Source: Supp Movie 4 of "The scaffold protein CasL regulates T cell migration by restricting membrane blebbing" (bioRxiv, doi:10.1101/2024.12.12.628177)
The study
The authors remove CasL (also called HEF1 or NEDD9) from activated primary mouse CD4+ T cells, by CRISPR or by using germline knockout mice, and test what it does in cells migrating on surfaces coated with integrin ligands.

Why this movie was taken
It is the control in a drug experiment. The T cell comes from a Cas9-expressing mouse and carries a non-targeting guide RNA, so CasL is intact. It is on glass coated with ICAM-1, a ligand of the integrin LFA-1, and was treated with 2.5 µM Y-27632, an inhibitor of Rho-associated kinase (ROCK) used to reduce actomyosin contractility. A companion movie shows a CasL knockout cell given the same drug. Single greyscale panel, apparently transmitted light; no fluorescent marker is stated. 63x objective, 1 s between frames, 1 min in total, 61 frames. The printed clock runs from 00:00 to 01:00, read here as minutes:seconds although it is marked "s". Scale bar 10 µm. The drug is not labelled in the frames; identification rests on the file's caption.

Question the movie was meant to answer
How do the shape, edge and movement of a control T cell on ICAM-1 behave over one minute in the presence of the ROCK inhibitor?

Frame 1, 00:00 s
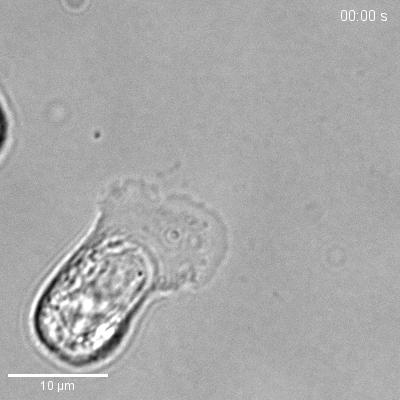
This activated CD4+ T cell crawls by coupling actin growth at its front to LFA-1 gripping ICAM-1 below. In migrating T cells generally, Arp2/3-driven actin polymerisation pushes out a thin lamellipodium, LFA-1 linked through talin to actin provides traction, and ROCK-driven myosin II contraction squeezes the rear and helps release its adhesions. CasL, intact here, is a scaffold in integrin signalling thought to respond to mechanical load. Y-27632 should lower myosin activity, so the movie asks how well this control cell keeps its shape, edge and progress with contractility reduced.

At the start the cell is clearly polarised despite the drug. It has spread a flat, nearly organelle-free sheet, reaching roughly 8 µm beyond the thick body, which suggests that front adhesion and actin assembly persist. The sheet's margin is scalloped into separate lobes, probably because protrusion is uneven along it, and the few round structures inside may be vesicles or small membrane folds. The body holds a smoother oval region toward the front, probably the nucleus, with granular organelles packed behind. The rear is broad and rounded, with no long trailing tail, so no failure of rear release is evident yet. Speed and direction cannot be read from one frame.

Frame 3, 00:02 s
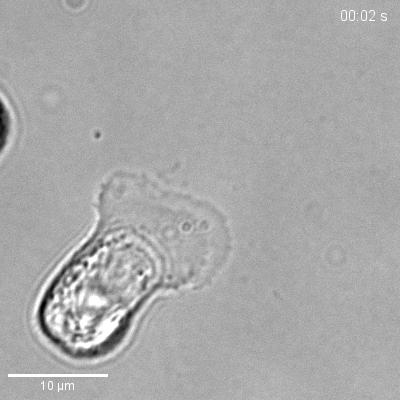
The cell is crawling forward with its front and rear moving together, so the force-producing machinery still works in the drug. Over two seconds the rear follows by roughly 0.7 µm and the front of the body by a similar distance, against a fixed speck on the glass. That is about 20 µm/min if sustained, an estimate from a very short interval.

The lamellipodium fills the deep notch between its lobes within the first second or so and becomes one broad, nearly continuous sheet, so the lobing seen earlier was transient. New actin polymerisation in the gap is the likely cause, with LFA-1–ICAM-1 grip providing traction. A round structure within the sheet moves forward by over 1 µm, so it is not fixed to the glass; it may be a vesicle carried by cytoplasm or a fold of the upper membrane. The rounded rear advances without drawing out a tail, which suggests that residual myosin activity or weak rear adhesion is enough for release.

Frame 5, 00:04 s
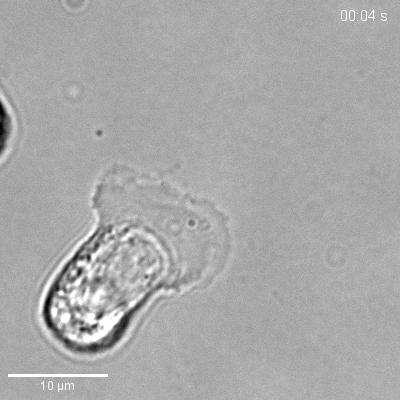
The cell keeps crawling, but its front now advances unevenly. The rear moves forward by about another 0.7 µm, keeping the earlier pace of roughly 20 µm/min, and the front of the body keeps up. Rear release therefore still looks smooth, with no tail.

The lamellipodium pushes out about 0.7 µm on one flank and also spreads sideways there, while the margin directly ahead of the opposite side of the body stays in place. The body closes on that stalled margin, narrowing the sheet there from nearly 7 to about 6 µm. Net polymerisation has probably shifted toward the advancing flank; elsewhere, actin assembly may be balanced by retrograde flow.

In the last second, much of the margin becomes finely jagged, perhaps from local starts and stops in protrusion or small ruffles. The round structure in the sheet moves forward again in that second, by about 0.6 µm, supporting the idea that it travels with the cell rather than being attached to the glass.

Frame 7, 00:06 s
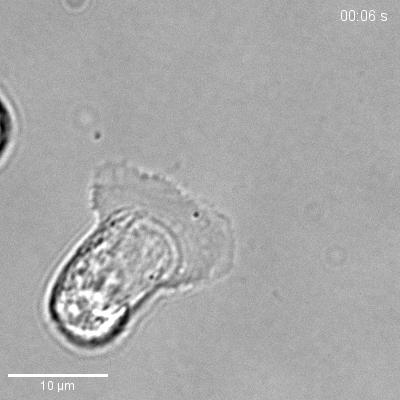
The cell body keeps advancing but the leading edge barely moves, so the body is now closing in on its own lamellipodium. The rear moves forward about 0.8 µm, a pace of roughly 25 µm/min, still rounded and without a tail. The front of the body gains about 1 µm, and more on one flank, where its boundary jumps forward mostly in the first second. The margin ahead gains only a few tenths of a micrometre, narrowing the sheet there from about 6 to 4.5 µm. Actin assembly along this central edge is therefore probably nearly balanced by retrograde flow, while forward forces still carry the body over adhesions already in place.

The sheet instead fills out at its two front corners, becoming a more angular fan, so net protrusion has shifted sideways. The round structure travels forward about 1 µm with the body and nears the margin, which again argues against attachment to the glass. Residual contractility could help push the body, but these frames cannot separate that from pulling at the front.

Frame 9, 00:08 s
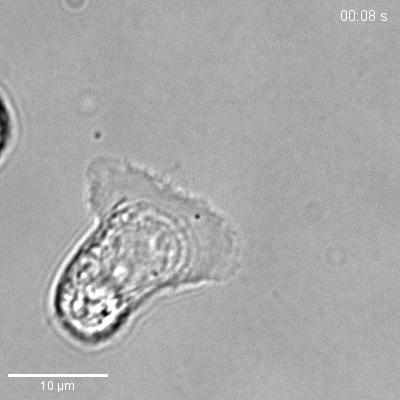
The cell keeps crawling at about 20 µm/min, and the thick body continues to run up onto a lamellipodium whose central edge is stalled. The rear advances about 0.6 µm with no tail, while the front of the body gains about 0.8 µm, so the sheet ahead shortens again by the better part of a micrometre. Both front corners push outward by about 0.6–0.7 µm, widening the fan, so net actin protrusion remains biased toward the sides.

Along one flank, the step between body and sheet smooths into a long concave edge with fine lines running beside it. Such inward curves usually form under tension between anchored regions, so membrane tension or residual cortical contraction probably persists. Curved ridges around the body's front may be membrane folds as it moves over the sheet, or only optical fringes at its sloping edge.

The dark round structure in the sheet now stays nearly fixed to the glass while the body approaches, so my earlier idea that it simply travels with the cell is weakened.

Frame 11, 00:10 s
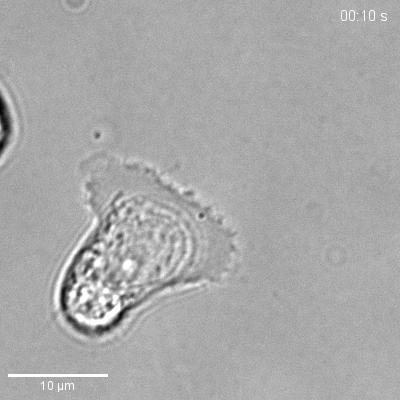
The cell keeps hauling its rear and body forward while the central leading edge stays stalled, so it is shortening against its own front. The rounded rear advances about 0.7 µm over the two seconds, near 20 µm/min as before, while a bright organelle in the body moves about 1 µm, near 30 µm/min. The cell contents are therefore moving forward at least as fast as the rear membrane. Rear adhesions evidently still release without leaving a tail, probably with help from residual contraction or membrane tension; these frames cannot separate the two.

The front corners no longer behave alike. One pushes sideways by about 0.7 µm, while the other stops and may slip back a few tenths of a micrometre. Net actin assembly has probably shifted to the advancing corner, with retrograde flow matching or exceeding it at the other. The margin looks more beaded, perhaps from small ruffles. The dark round structure moves less than half as far as the body, consistent with it being only loosely coupled to the body's advance.

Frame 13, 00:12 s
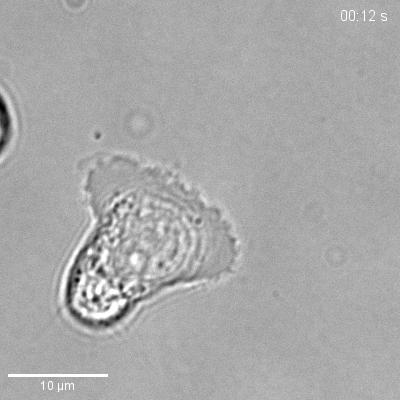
The cell keeps bringing its body forward while its front splits into two regions of differing activity. The rear and a bright organelle inside the body each advance about 0.9 µm, near 25 µm/min, and the rear stays rounded, so adhesion release still keeps pace with the drug present. A very faint thread now trails behind the rear, possibly a retraction fibre left by a last adhesion.

Protrusion has resumed on the flank that had stalled: the margin there advances by roughly 0.5–0.7 µm, mostly in the last second, and smooths into a rounded lobe, probably as new actin assembly outpaces retrograde flow. The opposite corner hardly gains ground but also becomes smoother. Between them the central margin remains stalled, and the body's front ridges now come within a micrometre or two of it, leaving little flat sheet there.

The dark round structure slips rearward by about 0.5 µm, also mainly in the last second, and meets the outermost ridges. This opposes the body's motion, so it is not simply carried along; it may be caught in retrograde actin flow, or be a membrane fold changing shape.

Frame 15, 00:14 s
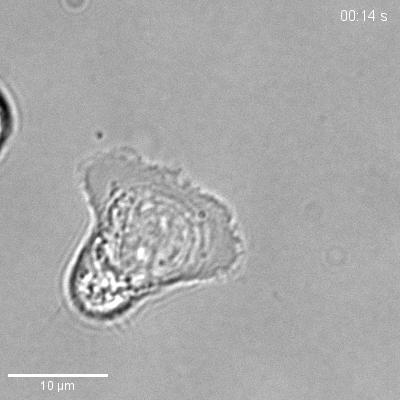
The cell restores net protrusion along much of its front while its rear keeps pace, so adhesion, actin assembly and rear release remain coordinated in the drug. The rounded rear and the bright organelle each advance about 0.8–1 µm, or 25–30 µm/min. The faint thread still trails behind the rear as the body moves off, which fits a retraction fibre, though there is still no broad tail.

The previously stalled flank advances by nearly 1 µm, mostly in the first second, and its lobe fills the adjoining notch with a smooth margin. The opposite corner also extends by roughly 0.7 µm. Actin assembly probably outpaces retrograde flow at both, while the jagged centre between them gains little.

The dark round structure moves forward about 0.8 µm alongside the body's ridges, so its rearward slip was brief and retrograde capture looks less likely. The flank between sheet and rear curves further inward, consistent with tension persisting in the membrane or cortex.

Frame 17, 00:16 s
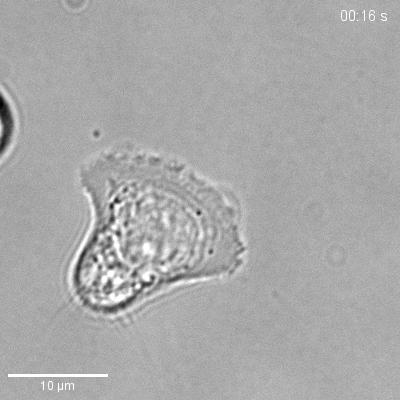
The cell now pushes forward along its formerly stalled centre as well, so leading edge and body advance more nearly together. Between the two front lobes, the margin gains roughly 0.8–1 µm and the notch largely fills, while the outer corners add little. In the last second a thin, smooth rim appears beyond the older beaded edge on one shoulder of the front. Net actin assembly has probably shifted back toward the middle and that shoulder. Short dark patches line up just inside the edge elsewhere, perhaps small ruffles.

The rear and bright organelle each advance about 0.8 µm, near 24 µm/min. The faint thread behind the rear becomes clearer and lengthens as the body pulls away, supporting a retraction fibre: most rear adhesion releases, while a thin membrane strand stays attached.

The dark round structure shifts about 0.4 µm sideways and slightly back, while a second spot nearer the other corner moves forward about 0.7 µm. Material in the front therefore does not move as one unit. The speck I treated as fixed also shifts about 0.3 µm in the last second while other marks on the glass stay still, so it is loosely attached and an imperfect reference.

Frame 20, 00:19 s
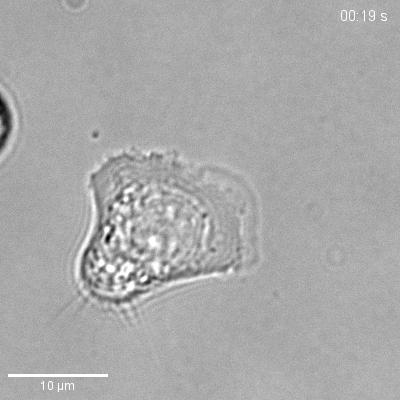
The cell is reorganising its front: it extends a new thin lamellipodium on one side and withdraws the other, so it appears to begin turning. On the advancing side, a smooth-edged sheet grows steadily past the old jagged margin, gaining about 1.5–2 µm in three seconds. The former margin remains visible as a ridge inside it, so this is probably fresh actin assembly renewing the edge rather than the whole sheet sliding forward. The opposite corner retracts by about 1 µm and its margin stays jagged, perhaps because retrograde flow or membrane tension now outweighs assembly there. The shift of protrusion toward the middle was therefore brief.

The rear advances about 1.4 µm, near 28 µm/min, while the bright organelle moves about 0.9 µm, so the back closes up behind the body. Several fine threads now trail from the rear, strengthening the retraction-fibre reading: the body releases while thin membrane strands probably stay attached. Rear retraction thus continues in ROCK inhibitor, though its driving force is not shown.

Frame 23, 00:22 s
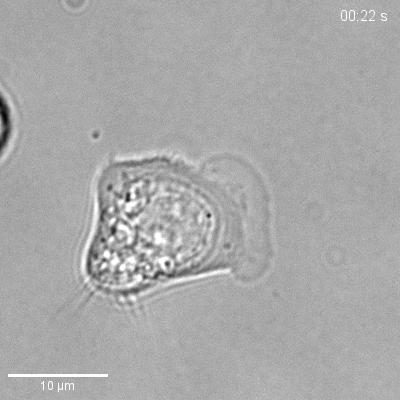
The cell continues its turn, committing protrusion to the new lamellipodium while giving up its old front corner. The new sheet advances another 1–1.2 µm at its leading margin and spreads around both ends into rounded lobes, becoming a smooth cap wider than its base. Its low contrast and lack of organelles suggest it is thin, and actin assembly is probably extending along an arc rather than at one point. The old-margin ridge inside it fades, as expected if the new sheet is absorbing it.

The opposite corner withdraws by roughly 1.5 µm, and its jagged margin draws in and straightens. The deep inward curve of the neighbouring flank flattens too, consistent with that anchored corner weakening or releasing. Lower local assembly, membrane tension or residual contraction could each contribute.

The rear and bright organelle advance only about 0.7 µm, near 15 µm/min, so the body slows while the front redirects. The retraction fibres persist without a broad tail, so rear release is slower but not failing.

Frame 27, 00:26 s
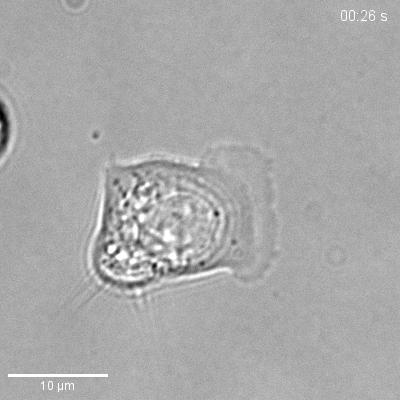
The cell slows further as its new lamellipodium stops growing evenly and its withdrawn flank settles into a quiet side. The rear, the bright organelle and the dark round structure each move only about 0.7–0.9 µm in four seconds, or 11–14 µm/min. They move together, so the slowdown affects the whole cell rather than just rear release. The dark structure lay in the sheet ahead of the body and hardly moved over the glass while the body caught up; it now sits at the front of the probable nuclear region and travels with it. Retraction fibres persist, and a short thread remains at the rear corner beside the withdrawn flank.

The sheet gains about 0.5 µm ahead but 1 µm or more sideways at one end, while its other end holds still. Its smooth margin becomes beaded and squarer, probably because actin assembly is now starting and stopping locally. The old jagged flank smooths into a taut-looking edge, suggesting that protrusion there has ceased and membrane or cortical tension shapes it.

The body advances toward the middle of the new sheet, so my earlier "turn" may be better described as replacing one front with a narrower one. Granular organelles behind the nucleus keep rearranging, so the cytoplasm there remains mobile.

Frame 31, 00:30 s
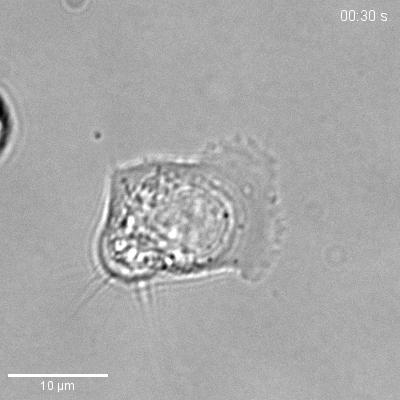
The cell keeps its slow crawl while its new lamellipodium becomes ragged and spreads again toward one flank. The dark round structure at the front of the probable nuclear region advances about 1 µm in four seconds and the bright organelle about 0.6 µm, or 9–15 µm/min, so the recent slowdown persists. The rear gains about 0.5 µm, and its retraction fibres remain attached as it pulls away, still without a broad tail.

The sheet's upper flank pushes outward by roughly 0.8 µm, while the margin ahead gains about 0.5 µm and the opposite corner barely moves. Its beaded edge breaks into fine, irregular projections with small dark spots, probably local ruffles or uneven actin assembly rather than one coordinated advance. The ridge inside the sheet fades as the edge roughens, so it may be flattening.

The quiet flank stays smooth, and the short thread at its rear corner fades as that corner draws in by about 0.5 µm, consistent with a last attachment releasing.

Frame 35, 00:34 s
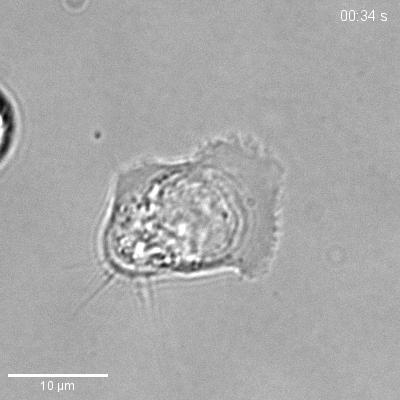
The cell's lamellipodium has stopped gaining ground over most of its front and the rear barely follows, yet the contents still move forward inside this nearly stationary outline. The bright organelle advances about 1 µm, near 15 µm/min, slightly faster than before, while the rear gains only about 0.4 µm, near 6 µm/min. The central margin stays put or slips back slightly, while one front corner pushes out about 1 µm to make the sheet angular. The margin stays finely toothed, so actin assembly probably continues but is nearly balanced by retrograde flow except at that corner.

Behind it, granular organelles withdraw from the rear corner farthest from the retraction fibres, progressively over the four seconds, and leave a smooth, organelle-poor wedge. That corner itself draws in only about 0.6 µm. The cytoplasm therefore leaves faster than the membrane retracts, perhaps because residual adhesion holds a thinned edge there. One more faint thread appears behind the rear.

The dark round structure does not move as the nuclear front passes it, so it is again uncoupled from the body and a poorer marker of body movement than I assumed.

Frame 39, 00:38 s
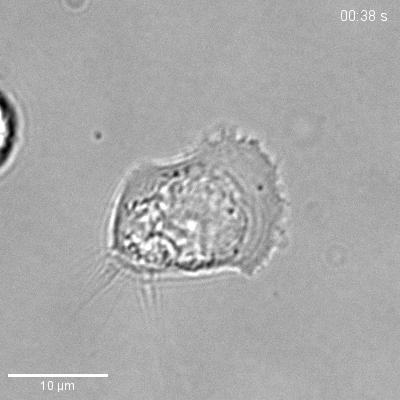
The cell's rear now keeps pace with its contents, as the rear corner it had emptied of organelles continues to pull in. That corner draws inward by about 1 µm at a fairly steady rate and rounds off. There is no sudden jump, so gradual peeling or slow contraction fits better than one held adhesion letting go. The rest of the rear gains about 0.7–1 µm, 10–15 µm/min, and the bright organelle again moves about 1 µm. The rear flattens into a straight edge ending in a sharper point, from which a fan of retraction fibres now spreads. The remaining rear attachment is probably concentrated there, with tension straightening the edge between anchors.

The lamellipodium reshapes from angular to arched: its centre and upper flank gain about 0.7–1 µm, while the projecting corner draws back slightly and the margin stays toothed. Actin assembly has probably shifted away from that corner. The second round structure, noted at 00:16 near the other corner, travels nearly 2 µm through the sheet toward the upper flank, mostly in the first two seconds and farther than the body, so material in the sheet is still mobile. Behind the nucleus, the granular organelles regroup around a new curved boundary, possibly a membrane fold or a large vesicle.

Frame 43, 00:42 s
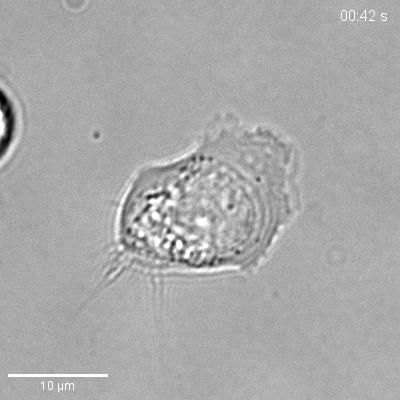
The cell concentrates protrusion at the front corner between its upper flank and its leading margin, so it steers obliquely while its body keeps crawling. That corner gains about 2 µm in four seconds and the flank beside the concave edge about 1 µm, whereas the opposite front margin straightens and draws back by nearly a micrometre. A thin pale rim grows beyond dark lines that probably mark the former margin and small ruffles, suggesting that fresh actin assembly is again building a thin sheet beyond the old front.

The rear and bright organelle advance about 1 µm, near 15–17 µm/min, so the pace holds. The retraction fibres at the rear corner gather into a thicker strand, probably as the retreating membrane narrows around fewer attachments. Organelles again pull away from the rear corner farthest from these fibres, leaving a clear wedge.

The curved boundary behind the nucleus is lost within a second, so a large stable vesicle now looks unlikely; it was probably a brief fold or organelle alignment. The body's ridges reach the second round structure, which shifts mainly sideways rather than advancing.

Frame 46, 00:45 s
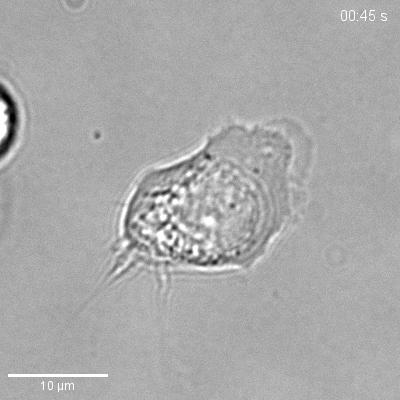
The cell keeps protruding at the same front corner while giving up the flank beside it, so the oblique steering continues along a narrower front. There its thin, smooth-edged sheet extends about 1.4 µm farther, and the old margin remains as a ridge inside. This repeats the renewal seen near 00:19, and again suggests fresh actin assembly ahead of an older edge. The flank beside the concave edge draws back by roughly a micrometre and its beaded projections disappear, probably because retrograde flow or membrane tension now exceeds assembly there. The opposite front margin hardly changes.

The bright organelle advances about 0.7 µm, near 15 µm/min, while the rear gains around 0.5 µm. Both groups of retraction fibres thicken where they join the body, consistent with membrane being drawn into strands that still hold the glass. The organelle-poor rear corner keeps pulling in gradually, by about 0.6 µm. The second round structure moves almost 1 µm toward the withdrawing flank, so it remains mobile.

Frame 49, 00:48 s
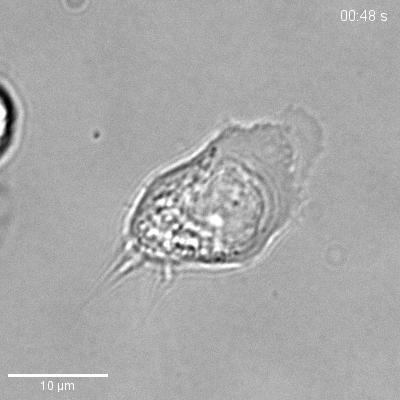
The cell narrows its protrusion to a single front corner and begins to free some of its trailing strands. The renewed lamellipodium extends another 1–1.5 µm there and becomes a lobe, smooth at first and then beaded, while the margin beside it hardly advances. Actin assembly probably remains focused at this corner. The neighbouring flank draws in and its concave edge straightens, consistent with lost support for protrusion and tension along the side.

The bright organelle advances about 0.7 µm, holding near 13 µm/min, and the rear follows by roughly 0.5 µm. One group of retraction fibres swings progressively toward the rear corner: its base barely shifts, while its far end moves several micrometres, so those outer attachments have probably let go. The longer group at the rear corner fades toward its tip but can still be traced to the same far point, so it remains anchored.

The second round structure briefly looks like a pale ring, then disappears near the body's ridges; a flattening fold or a vesicle moving out of the focal plane could explain this.

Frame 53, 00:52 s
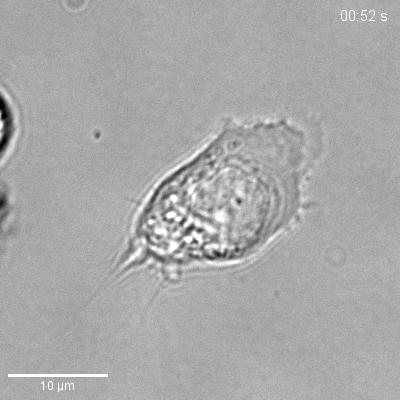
The cell slows and narrows as its latest protrusion stalls. The bright organelle advances about 0.5–0.6 µm in four seconds, or 8–9 µm/min, while the rear gains slightly more. The single front lobe stops extending; its outer margin becomes faint and ragged and slips back at its top, while the old-margin ridge closes on it by about 1 µm. Assembly there probably no longer exceeds retrograde flow. Fine spikes appear on the adjoining front flank.

A small ring-like body leaves the granular region beside the concave flank and moves about 2 µm into the sheet, much faster than the cell. It could be a vesicle under transport or a moving membrane fold.

At the rear, the far tip of the longer fibre group stays put while its base narrows into a cone, so this strand is still anchored under tension. A separate fine thread becomes clearer as the rear side withdraws, probably another retraction fibre.

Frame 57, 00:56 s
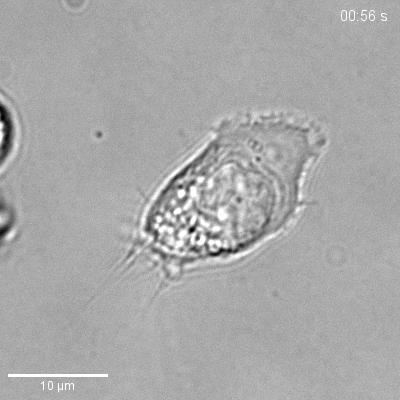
The cell's middle stalls while its rear still closes up and its front shifts again, so the ends are briefly out of step. The bright organelle and the dark round structure over the nuclear region move only 0.2–0.3 µm in four seconds, about 4 µm/min, but the rear gains about 0.7 µm, crowding the granular region.

Along the upper front, the lamellipodium pushes a beaded rim roughly 0.7 µm past its old margin and sharpens its leading corner, probably through renewed actin assembly. The adjoining flank draws in by about 0.5 µm and turns concave. A spike there keeps its tip in place and lengthens, so it now looks like a retraction fibre.

At the rear, the membrane cone thins into separate strands whose longest tip stays anchored. The fine side thread swings in the first second and its tip shifts over 1 µm, so it has probably lost its attachment. The ring-like body crosses another 2 µm of sheet, now sideways, while the cell body hardly moves.

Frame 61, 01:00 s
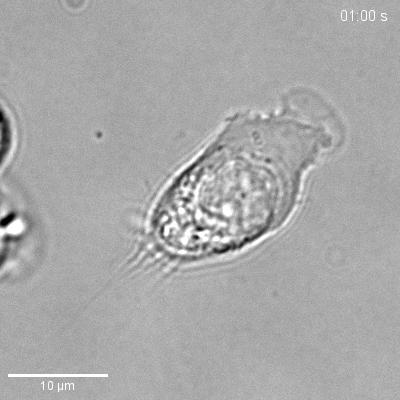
The cell ends the minute by renewing its front again and freeing more of its rear. From one front corner it extends a thin, smooth, organelle-free lobe, reaching roughly 2–2.5 µm beyond the old margin, which remains as a ridge at its base. The lobe grows steadily over three to four seconds, at about 0.7 µm/s, and is still advancing at the end; the adjoining front stays toothed and gains little. A burst of actin assembly is likely. In T cells short of Arp3, blebs are described as transient and balloon-like (PMC7028084), and this flat, steadily growing lobe resembles them less, though F-actin is not shown.

The bright organelle and the dark round structure each advance about 0.6–0.7 µm, near 10 µm/min, ending the brief stall. One membrane cone at the rear draws in and leaves several short strands, while a long retraction fibre persists. A neighbouring cell also spreads a thin sheet into view.

Over this minute, the drug-treated control cell stays polarised, repeatedly rebuilds its lamellipodium and crawls at variable speed without a broad tail. Whether the remaining contraction is essential cannot be judged, because the drug's degree of ROCK inhibition is not measured here.

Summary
In crawling T cells generally, actin assembly extends the front, LFA-1 grips ICAM-1, and Rho signalling helps detach the rear (PMC2808253). Y-27632 should weaken the contractile part of that last step. This cell nevertheless moved roughly 14 µm in a minute.

- 00:00–00:16: The cell moved at about 20–30 µm/min. Its body closed in on a broad lamellipodium whose centre stalled while its corners advanced. A faint retraction fibre appeared at about 00:12.
- 00:16–00:22: The cell built a thin, smooth lamellipodium beyond its old margin and withdrew the opposite corner. Several retraction fibres became clear at the rear.
- 00:26–00:34: The new edge became beaded and the cell slowed. The rear reached about 6 µm/min while the contents still moved at 9–15 µm/min.
- 00:38–00:48: The contents kept moving at about 13–17 µm/min. An emptied rear corner pulled in gradually. Protrusion concentrated on one front corner and the neighbouring flank withdrew.
- 00:52–01:00: The body briefly stalled while the rear closed up, then a new smooth lobe formed. The cell ended elongated again, trailing a long fibre anchored since about 00:26.

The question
This movie answers the descriptive question clearly for one cell. The cell changes from elongated to broad-fronted (00:10–00:15), to compact with a smooth cap (00:22), and back to elongated (01:00). Its edge alternates between smooth, growing sheets (00:22, 01:00) and beaded, slower margins (00:10, 00:34). It remains polarised and motile, with no broad tail and no clear balloon-like bleb.

It answers only partly what the drug or CasL does. The companion untreated wild-type cell also moved (about 20 µm) and renewed smooth sheets, but carried a rounded uropod on a neck, which this cell lacks. The companion knockout in drug moved about 22 µm with a flat lamellipodium and a narrow tail, whereas the untreated knockout cell formed rounded bulges. One cell per condition cannot show typical behaviour, and neither contractility nor ROCK inhibition is measured. In a T-cell line on ICAM-1, 10 µM Y-27632 slowed migration slightly and straightened paths (PMC2808253).

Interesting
1. Smooth sheets grow past an old margin that remains as a ridge (00:16–00:22, 00:42–00:48, 00:57–01:00). They spread over several seconds, and the untreated wild-type cell does the same, so the pattern does not need the drug. This favours Arp2/3-driven assembly over pressure-driven blebs. I am confident of the pattern and fairly unsure of its cause. Imaging F-actin with a membrane label, with and without Arp2/3 inhibition, would separate them.

2. Retraction fibres appear and persist even though the rear keeps advancing, and one stays anchored for over 30 s. Small LFA-1 attachments may outlast general rear release. The untreated wild-type cell also trails thin fibres, so they are not evidence of a drug effect; the missing uropod is a better candidate, still a guess from single cells. Labelled LFA-1 or talin, a Y-27632 dose series and many untreated controls would test it.

3. Two round structures in the front move independently of the body. One hardly moves over the glass while the body overtakes it (00:06–00:19), then mostly rides with the body; the other wanders several micrometres through the sheet (00:16–00:48). They may be vesicles or membrane folds; my confidence in their identity is low. A membrane dye and an endosome marker would tell.

